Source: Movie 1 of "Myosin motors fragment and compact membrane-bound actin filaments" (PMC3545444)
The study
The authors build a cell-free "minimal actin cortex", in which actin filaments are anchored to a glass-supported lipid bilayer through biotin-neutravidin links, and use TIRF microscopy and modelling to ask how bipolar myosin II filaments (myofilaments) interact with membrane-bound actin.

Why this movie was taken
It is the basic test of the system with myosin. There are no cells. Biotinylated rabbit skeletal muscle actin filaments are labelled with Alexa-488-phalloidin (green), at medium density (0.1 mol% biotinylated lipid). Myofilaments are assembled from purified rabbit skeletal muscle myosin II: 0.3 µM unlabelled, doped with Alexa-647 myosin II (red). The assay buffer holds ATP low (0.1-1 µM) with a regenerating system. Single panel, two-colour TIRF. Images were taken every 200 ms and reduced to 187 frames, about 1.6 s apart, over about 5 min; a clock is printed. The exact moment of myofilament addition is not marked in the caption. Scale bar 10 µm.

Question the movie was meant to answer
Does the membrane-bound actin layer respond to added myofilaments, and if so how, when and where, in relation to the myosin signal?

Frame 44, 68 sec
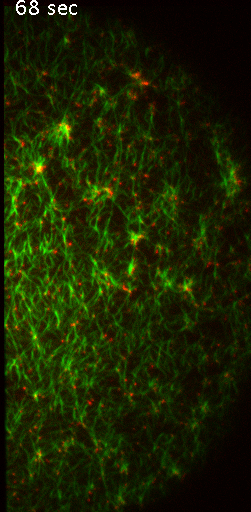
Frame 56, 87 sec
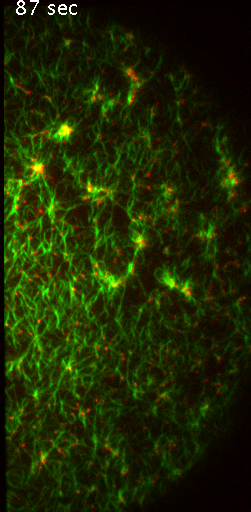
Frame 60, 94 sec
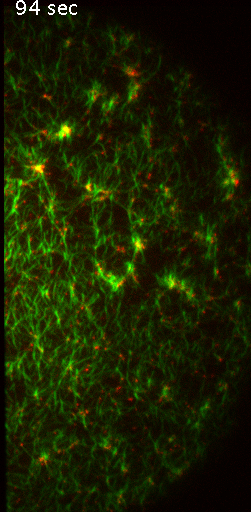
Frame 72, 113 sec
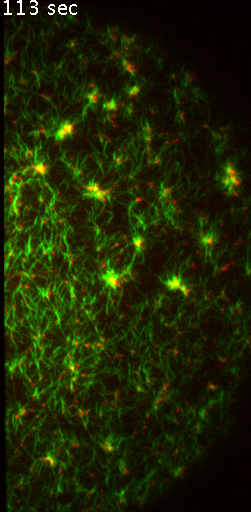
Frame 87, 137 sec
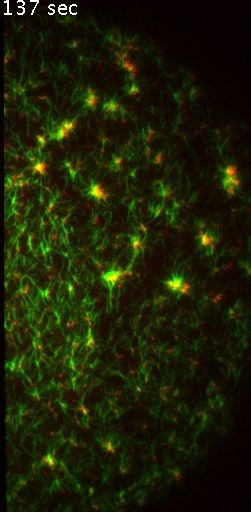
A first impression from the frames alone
Filaments shorten progressively across myosin-bearing mesh, including where the actin does not collapse. In the frames, long smooth filaments at 0-24 s give way after myosin binds to bent pieces and then short strands, and this also happens in mesh that forms only small foci. Phalloidin should block ordinary depolymerisation, and the listed components include no severing protein, so inference points to myofilaments mechanically breaking the filaments. Motor-driven disassembly would then run alongside gathering, giving a possible turnover route without severing proteins. Individual breaks are not resolved, and slipping apart, unbinding and bleaching remain possible.

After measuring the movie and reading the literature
Muscle motors break up membrane-bound actin filaments
After muscle myosin is added, the thread-like actin pattern outside the clumps loses its long straight runs within minutes, which fits (but does not by itself prove) the filament breaking that this same paper shows directly on sparse filaments and names in its title.

When muscle myosin filaments land on actin tethered to a membrane, the actin gathers into clumps. The first reader also saw long smooth filaments between the clumps give way to short, bent pieces.

First, what could not be shown. Nobody can read filament length from this dense mesh with the data at hand: two contour tracers saw no shortening, and the second failed its own sensitivity test. No single break was resolved in the one close-up I inspected. There is no dense-mesh movie without myosin. Nor does the mesh stay ungathered: holes and foci form in it, and its green signal falls by 26-33%.

The change of texture is real. Comparing long line detectors (about 6.7 um) with short ones outside the clumps, the ratio falls in 16 of 17 tiles of the field and rises in one. There is little trend in the frames before myosin, and dimming, noise and the clump mask explain only part of the fall. But simulated filaments that bend without shortening lower the ratio too, and long lines may be overlaps of filaments whose median length in the sparse layer is 2.2 um. So loss of long runs is seen; breaking, as its cause here, is inferred.

Evidence of breaking lies in the companion movies, which show individually visible filaments. In Movie 2, objects go from 358 to 471 and from 15.3 to 9.7 px over about 9 minutes. Dimming or blurring the first frame does not produce this, and it holds at four thresholds; traced length also drops 17%, so loss or compaction adds to it. One filament bends and comes apart in Movie 3, and actin disappears behind one moving myosin filament in Movie 4. A contribution from breaking in the dense mesh is likely, about 75%. A caution: the paper's table lists contraction without fragmentation at 0.1 uM ATP, inside the quoted range.

The source paper already makes this claim, in its title. It reports shortening in 21 of 21 sparse experiments, intact filaments without myosin (data not shown), a buckling model and a proposed role in actin turnover. It ties fragmentation to the pattern in Movie 1. Breaking by myosin is also known from gliding assays and tethered bundles. Only filament length in the dense mesh is unreported, and this movie cannot supply it.

Verdict: a sound reading that matches the authors' conclusion, not new. Sparse labels in a dense mesh, at full frame rate with a myosin-free exposure control, would tell breaking from bending and slipping.

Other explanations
1. Bending without breaking: bent synthetic filaments lower the same index, 0.59 to 0.55; bent strands seen. Contributes about 75%; sole cause about 12%. Not separable in Movie 1. 
2. Overlaps or bundles sliding apart with length conserved: sparse-layer starting median is only 2.2 um, so many long lines in mesh may be overlaps (inference). Contributes about 60%; sole cause about 12%. Not separable in Movie 1. 
3. Long filaments drawn into asters, short ones left: foci and holes form; green in mesh boxes falls 26-33%. Contributes about 50%; untested. 
4. Bleaching, dimming, masking: explain only part; oxygen scavenger present. About 5% as main cause. 
5. Light-induced breakage: the roughly 25 s without myosin shows no decline but is too short to exclude it; the paper's control is data not shown. About 5%. 
6. Focus change or splice at myosin addition: frame correlation drops from 0.975-0.977 to 0.962 near frames 17-18, but the index falls over the next 100 s or more. Unlikely.

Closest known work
Nearest, opened: PMC3545444 (source): same finding, mechanism and turnover proposal, proved on sparse filaments; it does not measure length in the medium-density mesh of Movie 1, and neither could I. Nothing else is left as new. PMC4995457 (opened): heavy meromyosin and full-length myosin on glass break actin by compressive buckling, more at low ATP; no membrane or mesh. PMC7846802 (opened): non-muscle myosin II stress nicks filaments in membrane-tethered bundles, with repair by monomers; inferred from new barbed ends. PMC7948409 (not opened, abstract opening only): says myosin motor activity fragments actin. PMC3529094, Murrell & Gardel 2012 (could not be opened): by title, in reference lists, buckling and severing in a biomimetic actomyosin cortex; a lead only. PMC7175421, PMC5429089, PMC5007339 (opened at search terms): related membrane systems; passages read gave no fragmentation result.

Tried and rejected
Ridge-run length at two thresholds (output cut off partway through the second) and a fixed-fraction contour tracer: flat or slightly rising in Movie 1, against the reading, but the second failed its sensitivity test. Tracer straightness was uninformative (1.02-1.04 everywhere). Replaced by the line-filter index, checked on synthetics and Movie 2, then tiled over the field. In Movie 2 the index plateaus after frame 41 and the 12/6 ratio even rises (0.878 to 0.930), so it is not a length meter. Late Movie 2 object counts fall back (471 to 339) as signal dims, so only frames 1-41 are used. Searched one close-up for a break in Movie 1: none resolved.

